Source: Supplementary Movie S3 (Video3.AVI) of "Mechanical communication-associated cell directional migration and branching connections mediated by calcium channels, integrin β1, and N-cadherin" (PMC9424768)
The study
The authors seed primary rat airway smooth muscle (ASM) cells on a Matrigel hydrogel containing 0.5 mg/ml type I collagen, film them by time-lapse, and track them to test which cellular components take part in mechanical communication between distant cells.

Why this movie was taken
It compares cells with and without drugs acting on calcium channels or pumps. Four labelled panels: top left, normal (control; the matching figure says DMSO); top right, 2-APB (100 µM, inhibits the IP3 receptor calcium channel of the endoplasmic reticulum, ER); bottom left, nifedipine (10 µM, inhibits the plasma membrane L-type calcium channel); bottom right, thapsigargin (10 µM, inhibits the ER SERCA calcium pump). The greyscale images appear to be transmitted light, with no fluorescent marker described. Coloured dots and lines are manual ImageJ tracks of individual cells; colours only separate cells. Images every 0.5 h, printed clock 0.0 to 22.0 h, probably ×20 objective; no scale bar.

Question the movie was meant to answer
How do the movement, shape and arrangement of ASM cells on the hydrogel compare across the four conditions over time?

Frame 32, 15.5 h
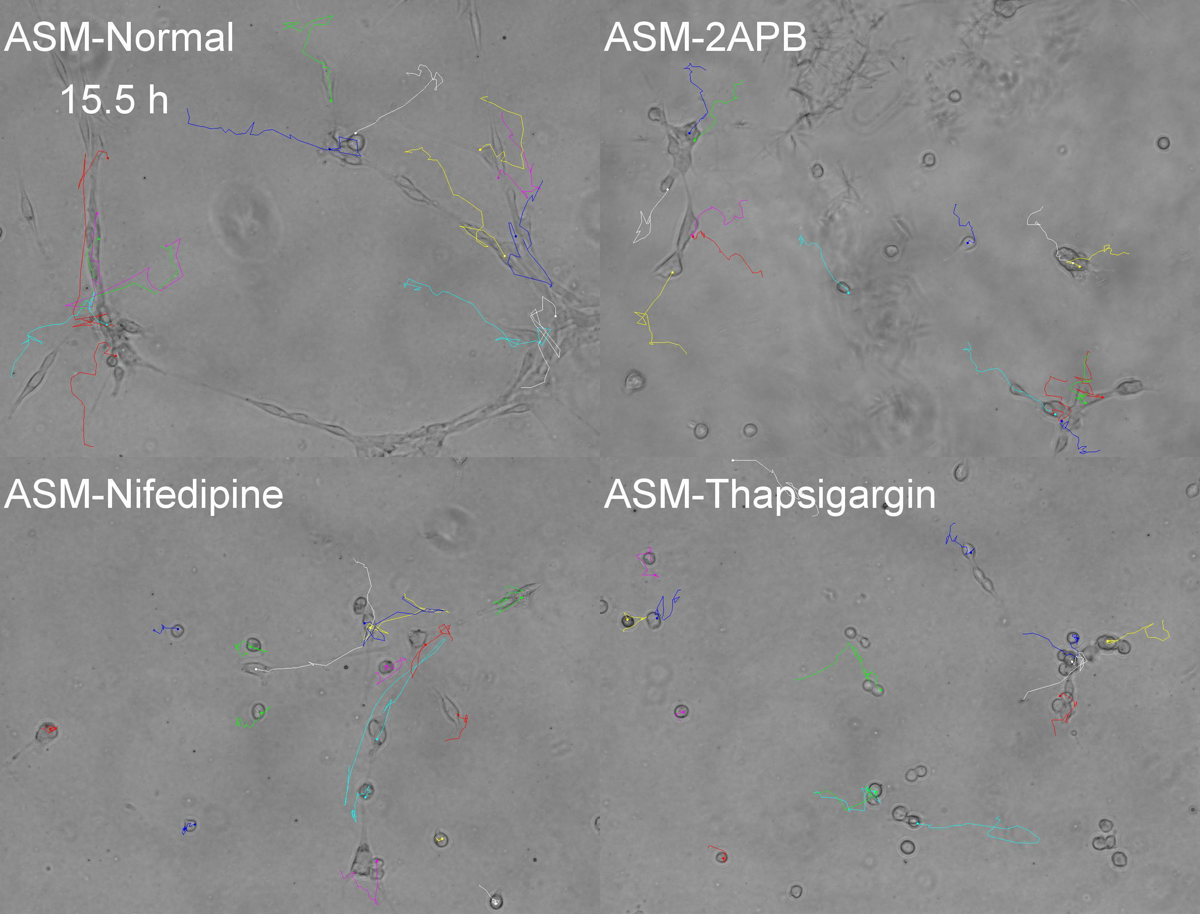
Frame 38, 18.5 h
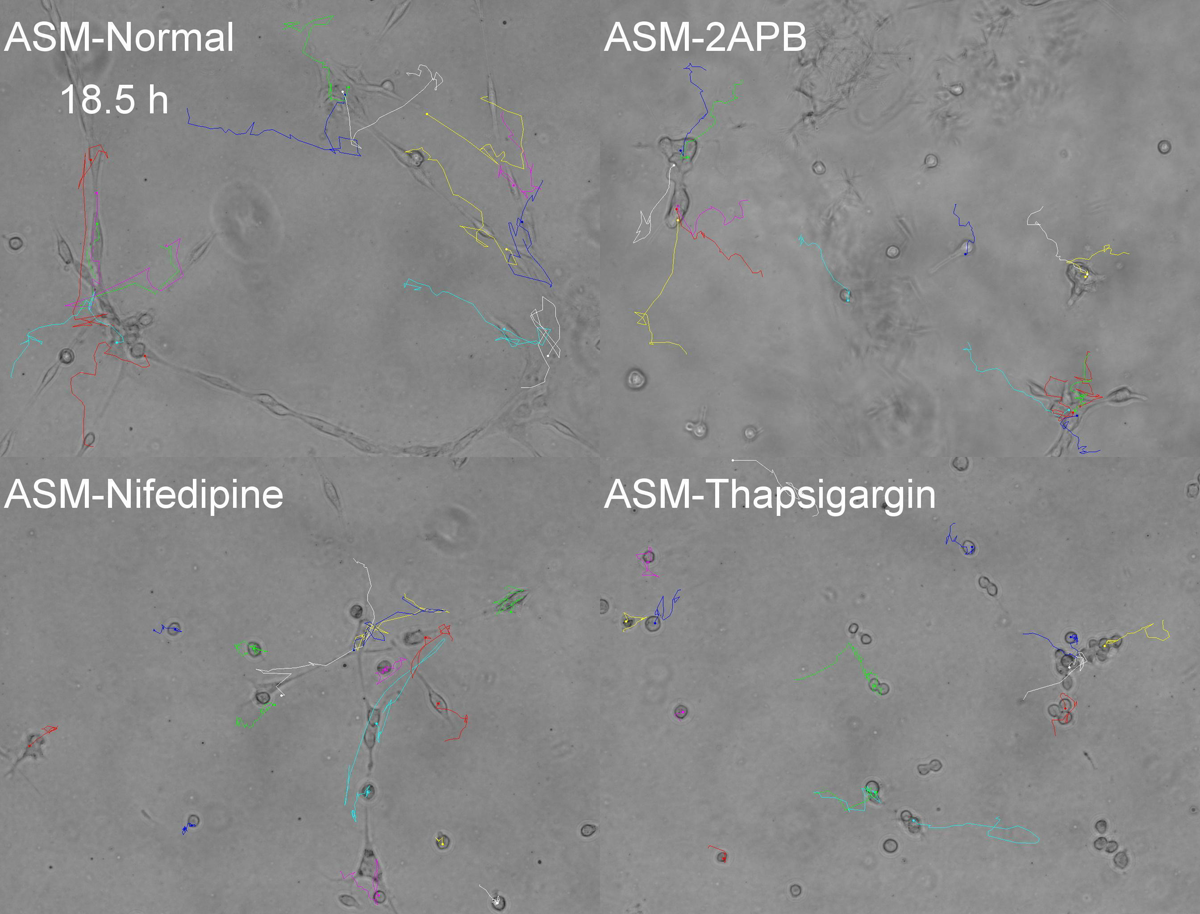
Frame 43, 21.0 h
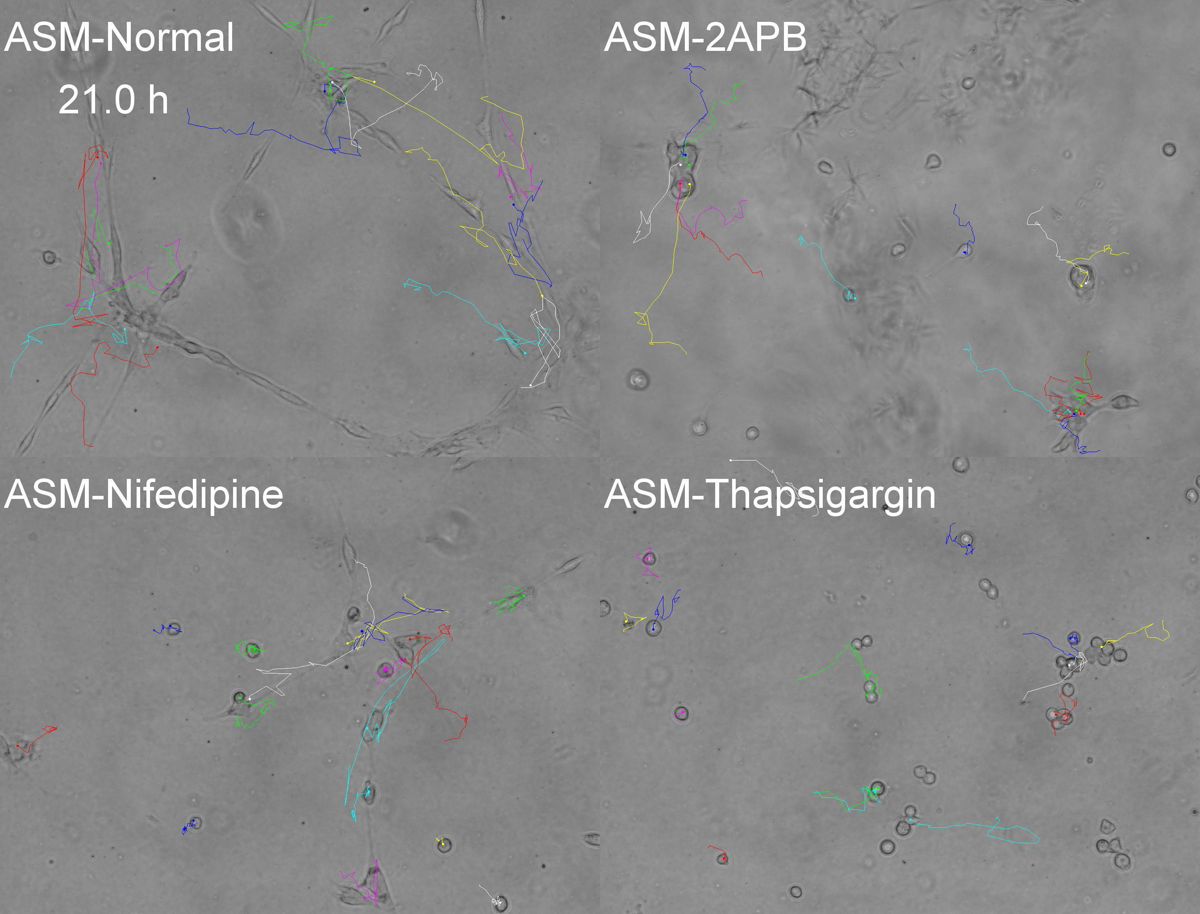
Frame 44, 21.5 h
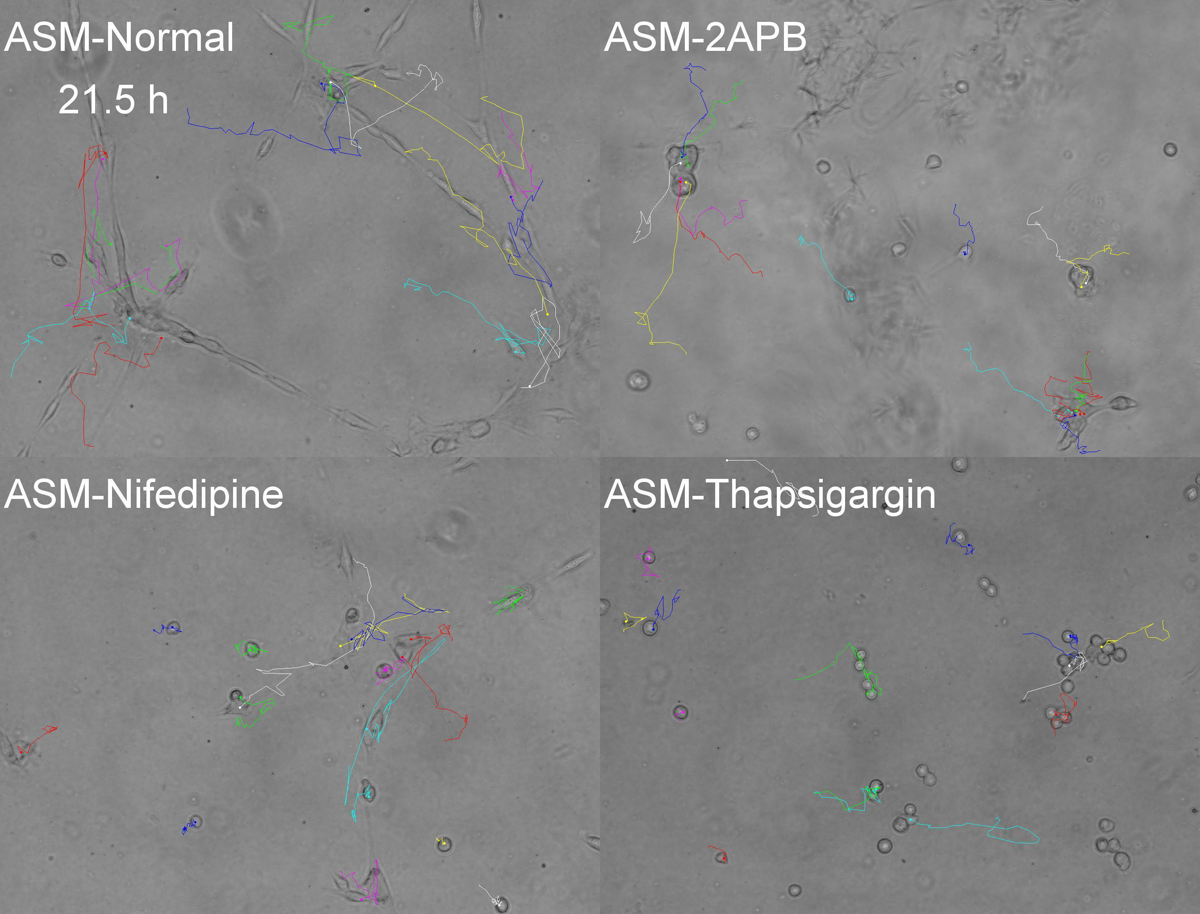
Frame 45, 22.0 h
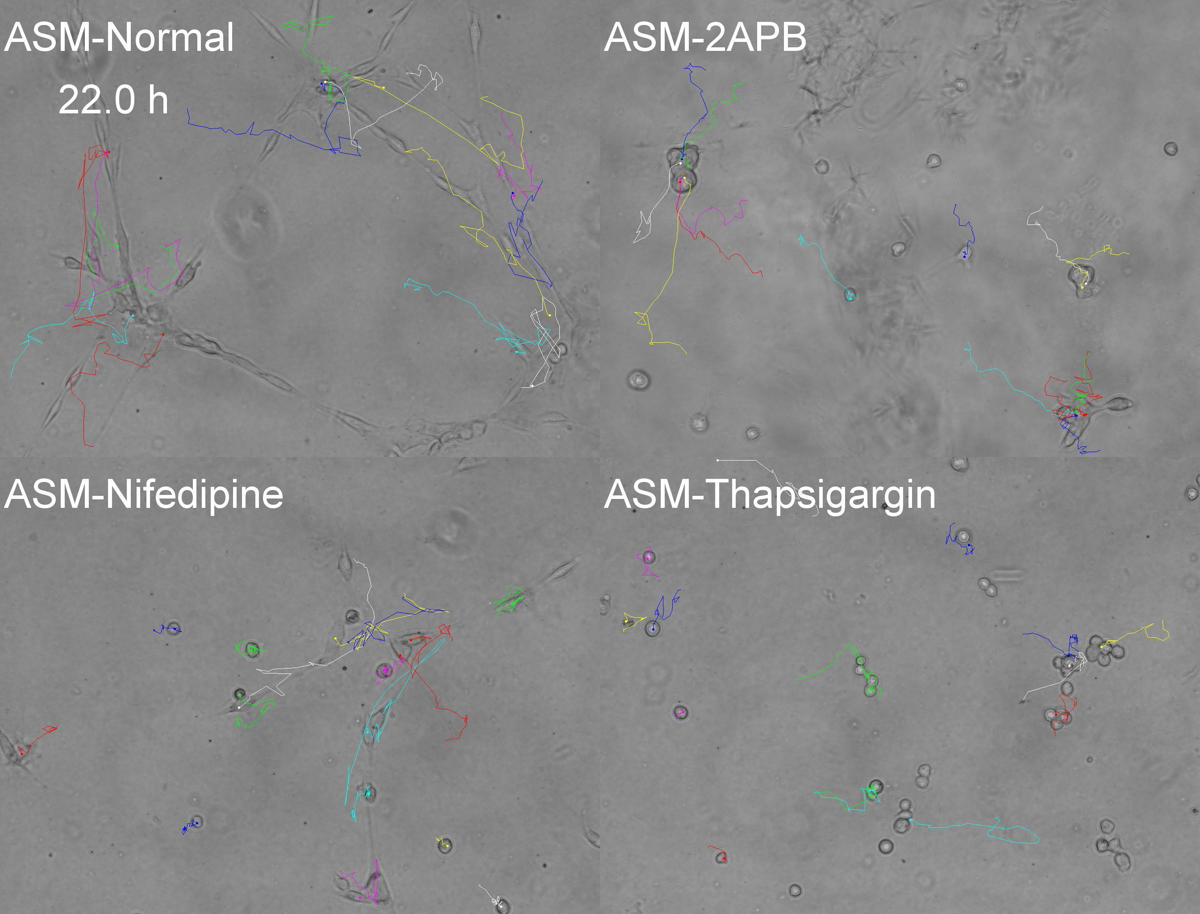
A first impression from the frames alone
2-APB and thapsigargin groups fail in different ways: smooth compacted bodies versus packed separate spheres. Seen: the 2-APB chain shortens into a thick lobed column in which individual cells are hard to count, and the right-hand 2-APB group becomes one rounded mass. Thapsigargin cells gather too, but remain crisp spheres in rows and rosettes. Inference: under 2-APB cell-cell adhesion and contraction may outcompete matrix adhesion, so groups compact as in tissue aggregates, whereas thapsigargin cells may lose both spreading and strong cell-cell contact. The notes describe both as rounding or compaction; treating them as opposite balances of adhesion and tension is a separate, testable idea. Unequal density and starting shape limit the comparison.

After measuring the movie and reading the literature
Two calcium drugs leave differently shaped cell clumps
In one filmed field per drug, three of four cell groups given 2-APB drew together into smooth lumps, while cells given thapsigargin ended as separate balls, at least three pairs of which appeared when one ball split in two.

The tests that would settle the cause cannot be run here: there is one field per drug, no junction or adhesion marker, and contact angle failed. Whole-group outline solidity also failed to separate the drugs, because tracks and halo spoil it. What follows is mainly direct viewing plus limited measurement.

In the 2-APB field 3 of 4 groups coalesce. A chain of spread cells shortens over frames 32-45 into a lobed body in which cells can no longer be counted. Its lower part is 23 px wide and holds three track ends; lone cells are 12-17 px. A small upper-right group rounds up too. An isolated lower-left pair, not in the original note, is the cleanest case: aspect ratio falls from about 1.5 to 1.0-1.1. The fourth group, at lower right, stays a branched star, so the first reader's "right-hand group" is only half right.

In the thapsigargin field spindle cells round up one after another around frames 20-24 and end as separate spheres. One pair in the cluster does look like a single smooth oval at frames 26-33 before separating again, so the contrast is one of lasting outcome. Three times, one sphere becomes two between consecutive frames. Division is the likely reading; volume fits roughly in the one case measured and nothing marks DNA. That doublet tumbles for 19 h without parting, spreading or merging. Some rosette cells may therefore be sisters, but no count was possible inside the clusters.

The mechanism is not shown. Smooth bodies were read as cell-cell adhesion winning. Yet one N-cadherin siRNA chain in Video5 ends as a similar body. Knockdown may be partial and it is a single group, so this weakens the idea without excluding it. Contraction with poor matrix hold would be enough, as in other smooth muscle clusters (PMC10008632). The 2-APB panel was probably a separate recording, so dish differences remain a serious rival at about 30%.

The paper prints both end states in Fig. 2B,C, but its text says only that both drugs give round cells with less migration and branching. Rounded smooth muscle clusters are known. What is left is a small, unreplicated contrast and a caution: separate sister pairs from cells that met before comparing adhesion between drugs.

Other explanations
1. Field and dish differences only (about 30%). For: one field per drug, denser 2-APB start, probable separate recording, 1 of 4 2-APB groups does not compact, and a thapsigargin pair is transiently smooth. Against: the isolated 2-APB pair coalesces with no neighbours, the followed thapsigargin doublet does not.
2. Opposite adhesion/tension balances exactly as first proposed (about 10%). For: shapes fit textbook compaction versus non-compaction. Against: a similar body with N-cadherin siRNA (one group; knockdown checked as mRNA, S3, a check, extent not read) and sphere origin by division confounds contact shape. Weakened, not excluded.
3. Focus or stacking makes 2-APB outlines smooth (about 5%). For: size readings depend on focus, two panel steps lie in the window, and upright stacking could hide a cell. Against: bodies are 20-23 px wide against 12-17 px for single cells and merging is gradual.
4. Cell death or ER stress drives thapsigargin rounding (contributor, no separate probability). For: one cell disintegrates around frames 25-31 and another darkens and shrinks; 10 µM is high (established knowledge). Against: most spheres stay smooth to frame 45 and some appear to divide.
5. The 2-APB pair is sister cells fusing back after incomplete division. Not excluded for that pair; does not explain the column, which joins separately tracked cells.

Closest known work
Nearest independent paper: PMC10008632 (opened, passages). Aortic smooth muscle cells contract off the substrate and round into hemispherical clusters that sometimes fuse; blebbistatin slows this. Same: contractility beating substrate adhesion gives rounded multi-cell bodies. Differs: dense sheets, no calcium drugs in the passages read. Left as new: only the unreplicated 2-APB versus thapsigargin contrast and the apparent divisions without respreading.
PMC9424768 (opened, source): same images; reports rounding for both drugs and clusters with N-cadherin siRNA; does not compare clump shape.
PMC11118126 (opened, passages): same hydrogel model; alpha-catenin siRNA gives unstable branches, more clusters and free cells. My search there for 2-APB and thapsigargin returned no passage.
PMC11078555 (abstract only): contractility and tissue surface tension keep spheroids compact.
PMC12191188 (abstract opening only): asks whether mesenchymal stem cells finish cytokinesis without adhesion; title says they do. Not opened, but it makes division of unattached spheres less surprising.

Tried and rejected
Texture segmentation of whole groups took in track lines and halo; at frame 45 it gave solidity 0.65-0.67 for both 2-APB groups and 0.66-0.88 for thapsigargin groups, that is, NO greater smoothness for 2-APB. I reject these as a shape test, but no automatic outline measure supports the claimed smoothness; that rests on viewing and on the pair's aspect ratio. Threshold tracking of mid-field thapsigargin spheres failed in many frames (areas 13-44 px), so two splits rest on viewing alone. Contact angle failed. Circle fits failed on some track-covered thapsigargin cells. ITGB1 siRNA, ML-7, blebbistatin and cytochalasin D panels were viewed, too few groups to use. Division rates in control, nifedipine and 2-APB were not counted, so divisions are not shown to be special to thapsigargin. A control pair round at frame 18 and spread at 19 may be a division that respreads; not verified.

